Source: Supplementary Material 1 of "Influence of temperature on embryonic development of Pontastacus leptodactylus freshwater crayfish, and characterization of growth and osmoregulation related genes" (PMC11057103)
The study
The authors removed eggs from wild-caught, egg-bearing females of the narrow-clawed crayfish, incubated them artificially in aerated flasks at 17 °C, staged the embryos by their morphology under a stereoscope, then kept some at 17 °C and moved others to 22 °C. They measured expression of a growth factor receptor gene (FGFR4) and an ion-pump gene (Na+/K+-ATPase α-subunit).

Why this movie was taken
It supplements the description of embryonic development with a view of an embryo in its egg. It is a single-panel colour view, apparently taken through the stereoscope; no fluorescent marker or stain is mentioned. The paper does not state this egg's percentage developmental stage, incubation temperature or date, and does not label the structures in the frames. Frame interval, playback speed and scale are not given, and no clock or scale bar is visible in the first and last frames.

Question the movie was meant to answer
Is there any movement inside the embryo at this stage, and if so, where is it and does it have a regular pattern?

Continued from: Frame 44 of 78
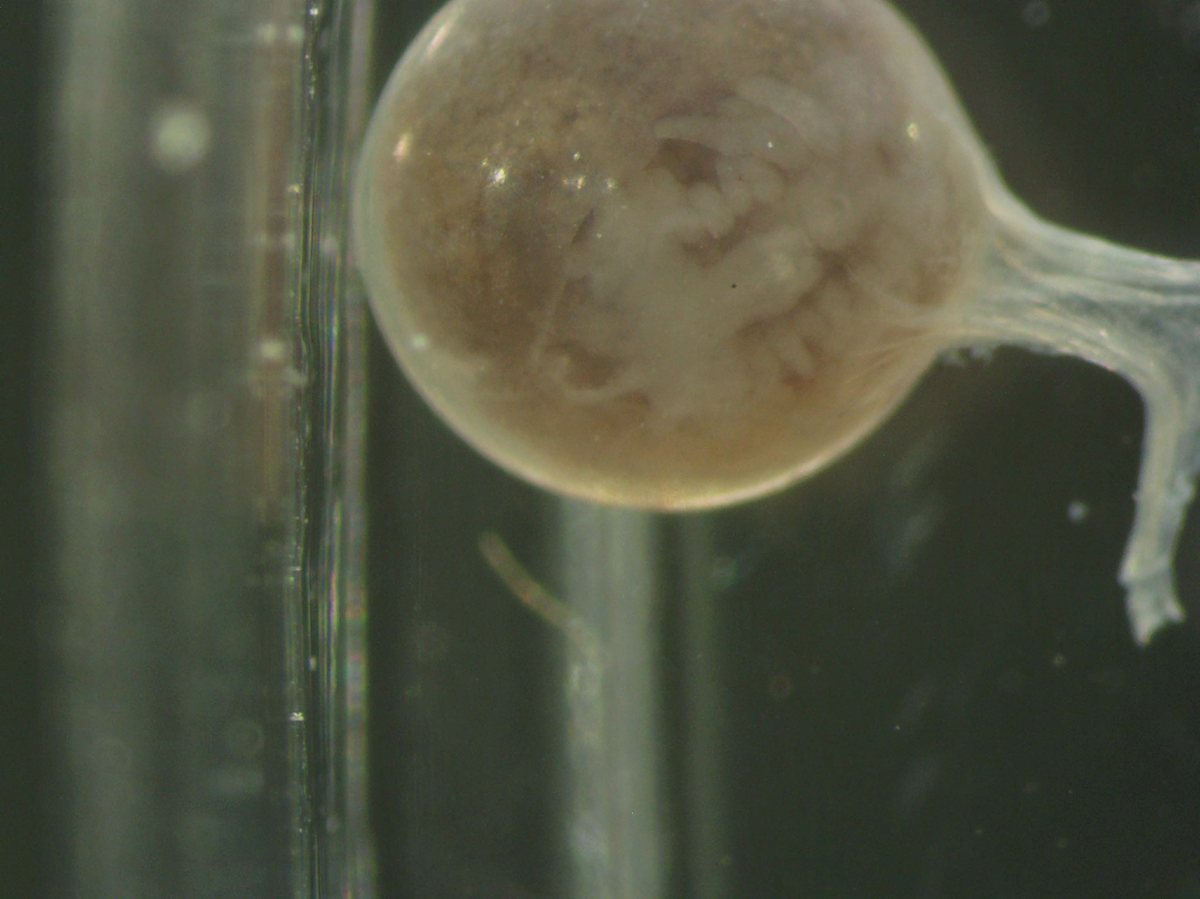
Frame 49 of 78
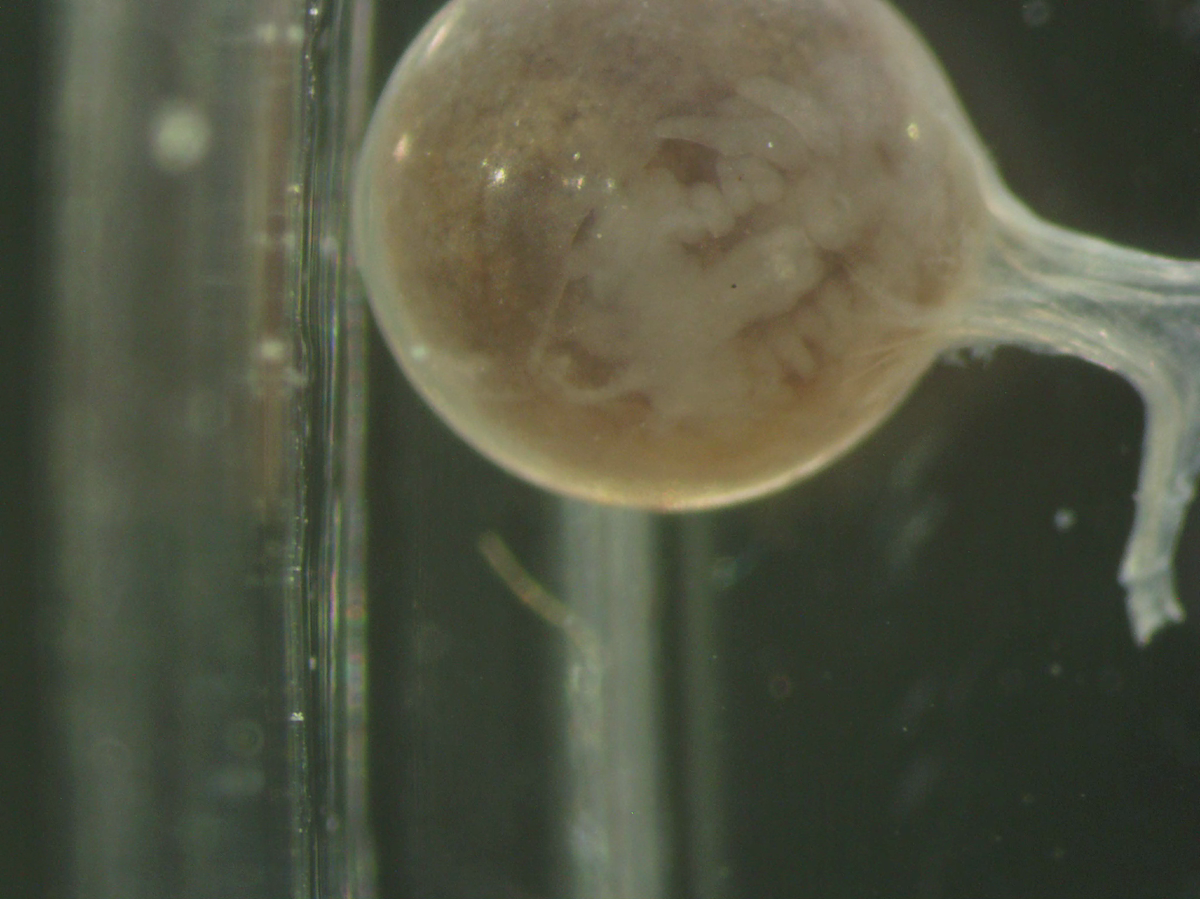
The embryo's beat returns in strength. Strokes at frames 45 and 48 move the rim of the far-side yolk pocket toward the yolk mass by about 0.2-0.3% of the egg's width, and the tissue is back by the next frame. The blunt tip and lobes nearest the stalk are tugged along as before, with the egg outline, glints and stalk fixed. The spacing is again three frames, and both strokes fall where the earlier rhythm predicts. The quiet stretch therefore did not reset the pace, which suits a continuing pacemaker with weak or missed strokes better than a full stop.

The yolk crescent along the lower margin darkens again from about frame 45, much as it did some 33 frames before. A recurring slow change of yolk or overlying tissue, perhaps gut movement, is possible, but light is not excluded.

Outside, the particle beside the torn end, a fainter speck nearby and the pale spot at the yolk margin all descend by similar small steps, without following the beat. A slow current or settling would carry them.

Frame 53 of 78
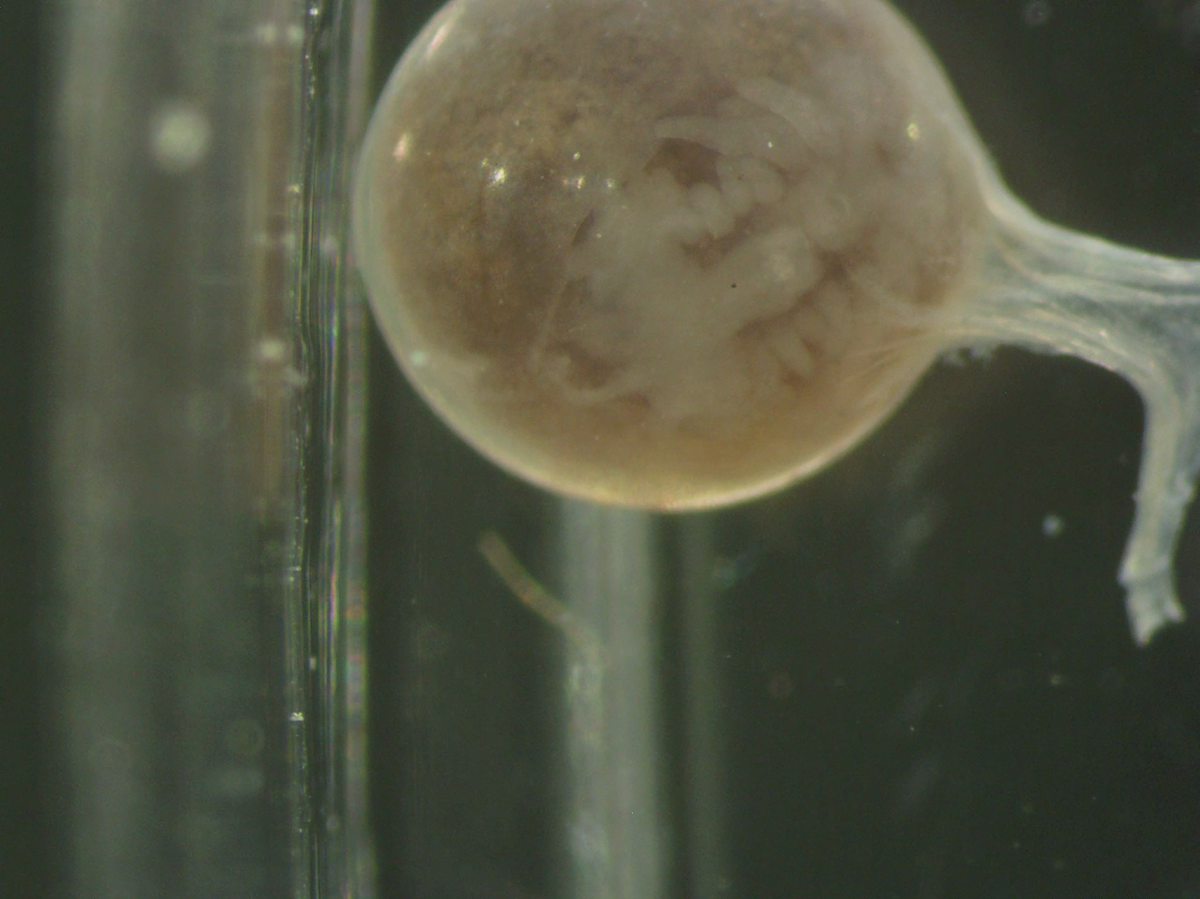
The embryo's beat is faint again. One small stroke near frame 51 shifts the rim of the far-side yolk pocket and the blunt tip by about 0.1% of the egg's width, three frames after the last, and no other stroke appears. Small strokes recur among large ones, so either the force varies from beat to beat or the frames sample some strokes off their peak.

The yolk crescent along the lower margin turns from dark to bright between about frames 50 and 53, repeating the earlier quick recovery. The lobes nearest the stalk and the blunt tip shift back slightly at the same time, by about 0.1-0.2% of the egg's width. That hints at a slow internal movement under the faster beat, such as gut or body-wall muscle, but it is small and the cause is a guess.

Outside the embryo, the particle beside the stalk's torn end moves toward the egg as it descends, while the fainter speck nearby drops almost straight down and the pale spot slides a little further. Uneven flow, settling or both could carry them, and none steps with the beat.

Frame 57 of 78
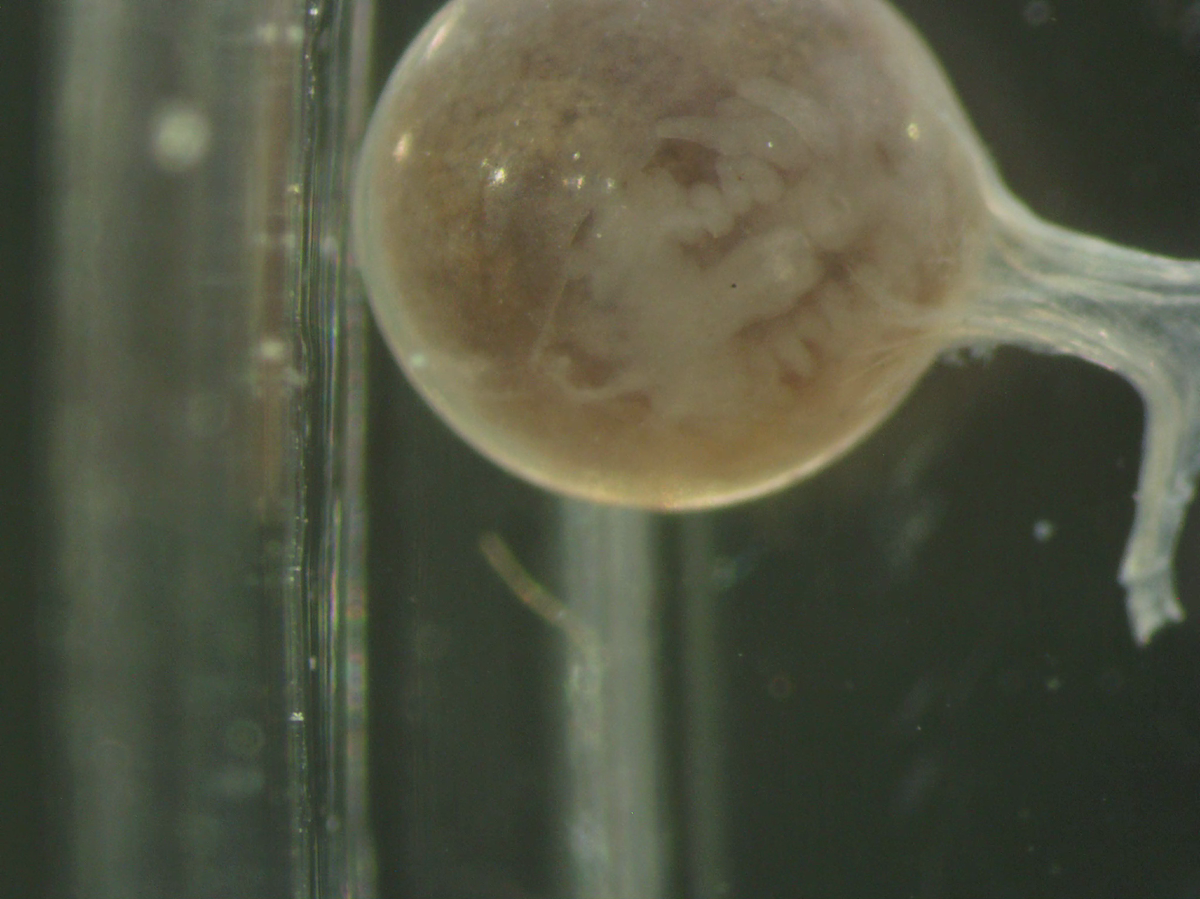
The embryo's beat is plain again, with strokes at frames 54 and 56. Each draws the far-side rim and its yolk pocket toward the yolk mass, the blunt tip and lobes follow weakly, and everything is back by the next frame. The pocket looking broader at the end is the tissue relaxing after the second stroke. The site has now pulsed many times at an average of one stroke per 2.9 frames, so the repeated attention this border drew reflects a real beat, most probably the heart's.

The yolk crescent along the lower margin stays bright until frame 56 and then fades, as it did after the earlier episode. Two episodes about 33 frames apart could be a slow cycle, perhaps of the gut, but two are too few to say.

Outside, the particle by the stalk's torn end drifts smoothly on toward the egg, carried by water rather than by the embryo.

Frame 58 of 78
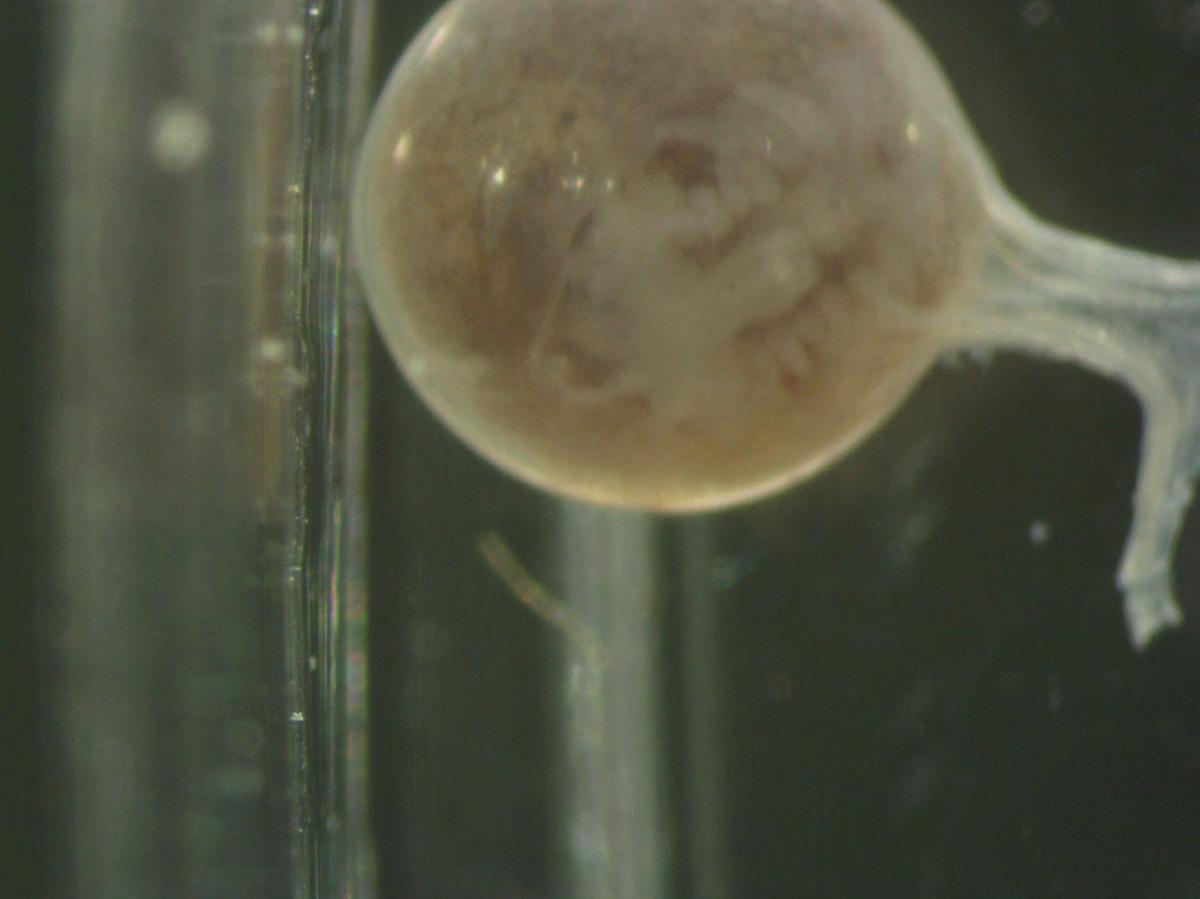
The whole egg is nudged in this single-frame step. Its lower margin drops by about 0.3% of the egg's width and the torn end of the stalk by nearly twice that, moving slightly toward the egg as well, while the glass beside it does not move. The displacement is therefore real and not camera shake. The stalk moves most, so the push probably came through the water, with the egg swinging on its tether. Fine detail in lobes and stalk fibres blurs together, which fits movement or a small change of focus rather than muscle relaxing.

The embryo is carried along. The far-side yolk pocket, lobes and blunt tip shift broadly with the egg, so no separate stroke can be identified here, and none is due until the next frame. A hard contraction of the embryo could in principle rock its egg, but the heartbeat so far has not done so.

The dark speck, faint as it becomes, moves with the egg, so it belongs to the egg or its covering rather than to the optics.

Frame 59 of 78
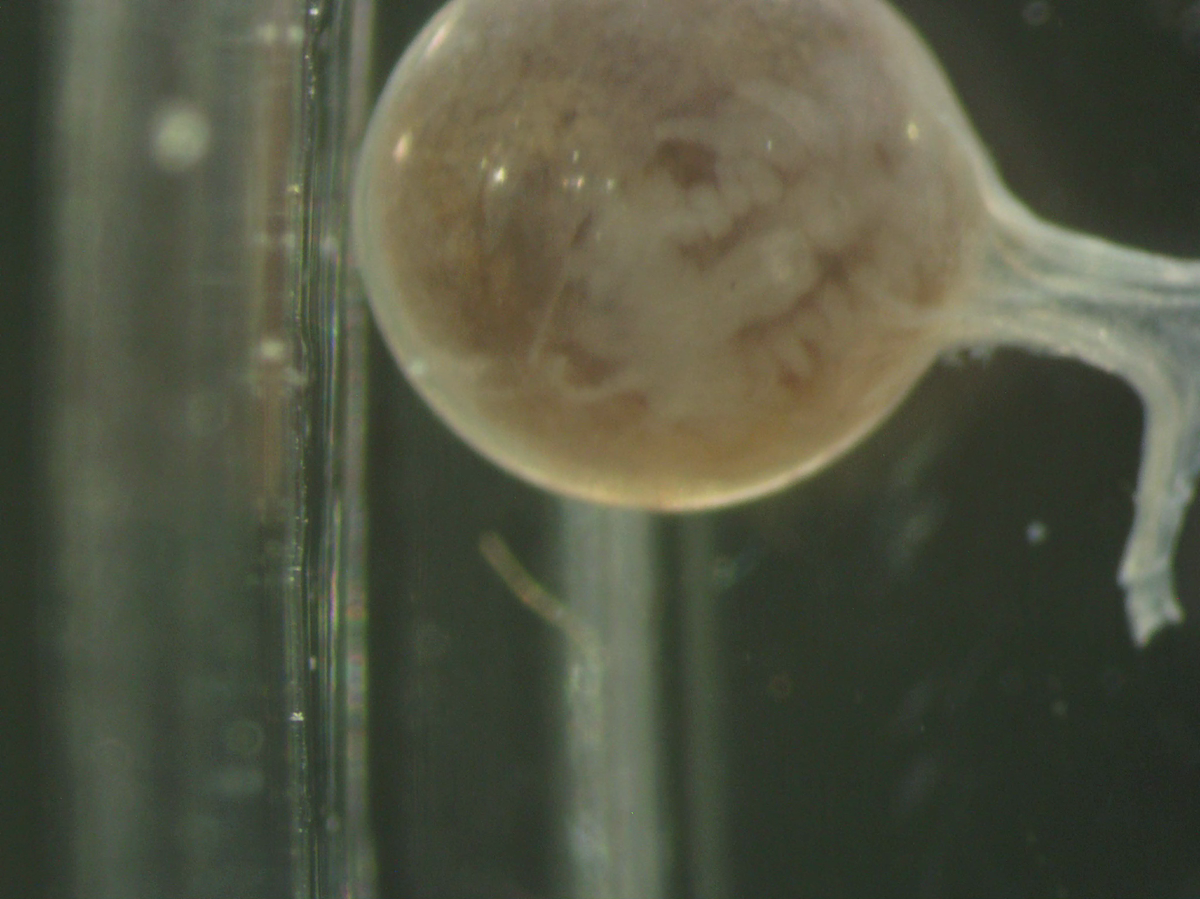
The embryo beats in this single-frame step while the egg swings back. The egg's lower margin and the torn stalk end recover most of their sudden drop, carrying the embryo with them. The far-side yolk pocket and rim instead end up displaced toward the yolk mass by about 0.3% of the egg's width relative to the surface glints. That is a contraction, three frames after the previous one and in the usual place. The nudge neither triggered nor delayed it.

The two motions separate cleanly: the swing is shared by egg, stalk and embryo, and points back toward rest, whereas the stroke is largest at the far-side corner and hardly present at the surface. The swing is probably a passive response to a water disturbance.

The particle beside the torn end edges further toward the egg with almost no descent, which fits water motion and says nothing about hemolymph.

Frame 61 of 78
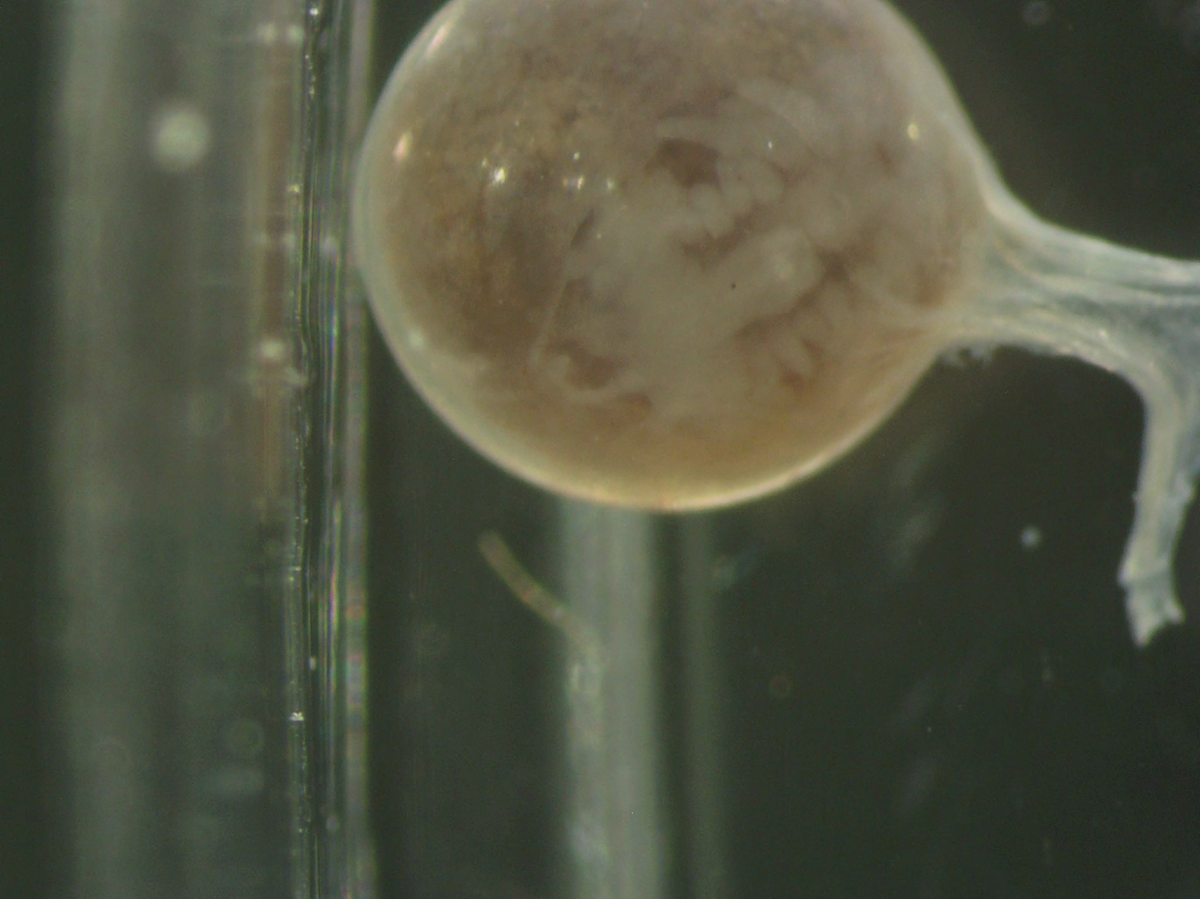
The embryo relaxes between beats. After the last stroke the far-side yolk pocket and rim ease back toward the stalk and by the end sit at their resting place, with no new stroke; the next is not yet due. The egg itself is still settling after its nudge, with small leftovers at the stalk's torn end.

The water around the egg is disturbed. The pale spot at the egg's margin, which had been descending, barely moves at first and then jumps upward by about 4% of the egg's width. A faint speck in open water near the stalk's torn end jumps up by a similar amount in the same step, while the brighter particle there drifts down and toward the egg. A sudden shared rise far larger than any stroke, seen on both sides of the egg and with no tissue following, means flowing water rather than pumped hemolymph. It makes the spot very probably debris outside the egg. The brighter particle may lie at another depth, where the flow differs.

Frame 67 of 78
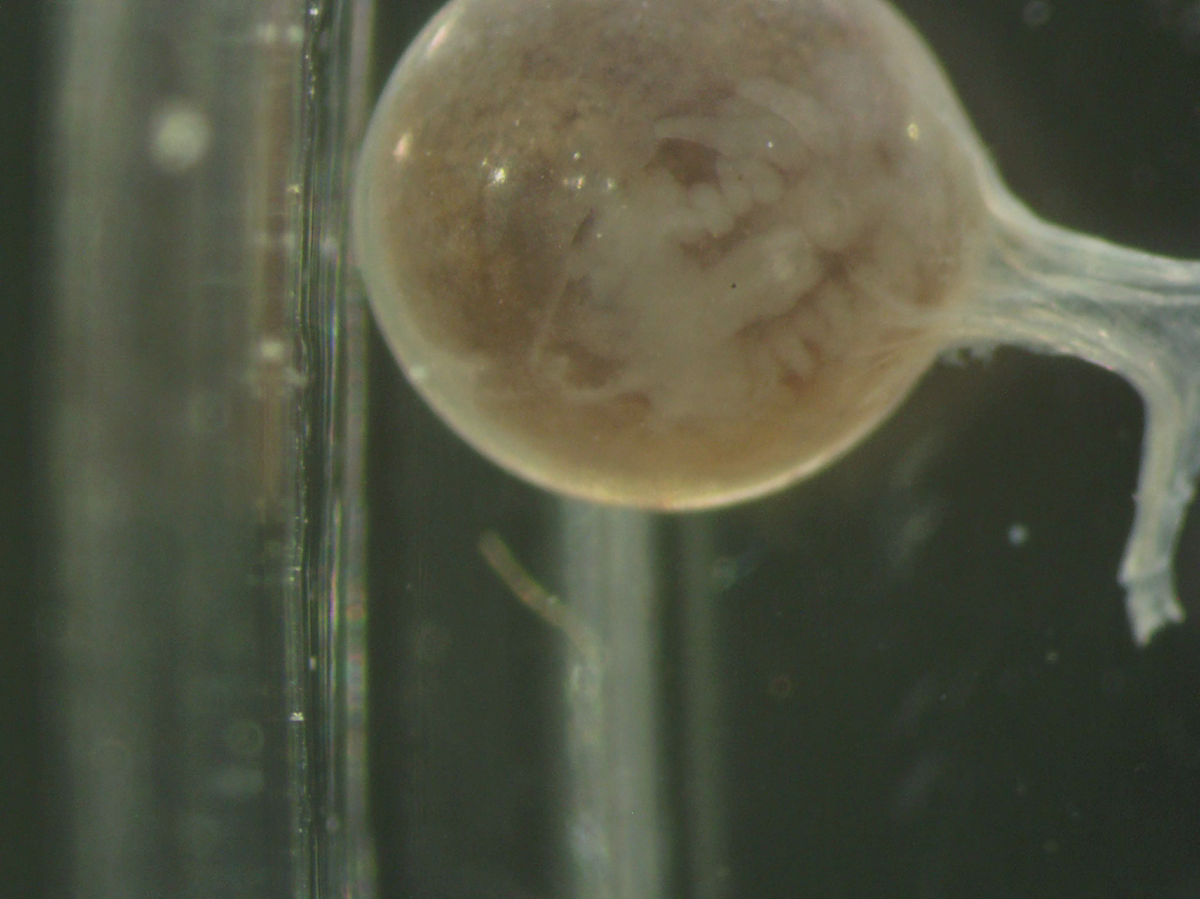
The embryo continues to beat. A strong stroke at frame 62 moves the far-side pocket and rim toward the yolk mass by about 0.3% of the egg's width and is reversed by frame 63. The stroke due near frame 65 is not visible, and a new one is starting at frame 67. The spacing still fits one beat per 2.9 frames, so the missing stroke was probably weak or fell between frames. The blunt tip and lobes nearest the stalk are tugged at frame 62 while the glints stay put. The nudge to the egg has left the pace unchanged.

Outside, water motion is faster than before. The pale spot at the egg's margin creeps up at first and then drops by about 7% of the egg's width in three frames, passing its level before the upward jump. The particle near the stalk's torn end drifts on toward the egg while bobbing up and down. Such swings are many times larger than the tissue strokes and do not match their rhythm, so they are flow around the egg and not circulation within it.

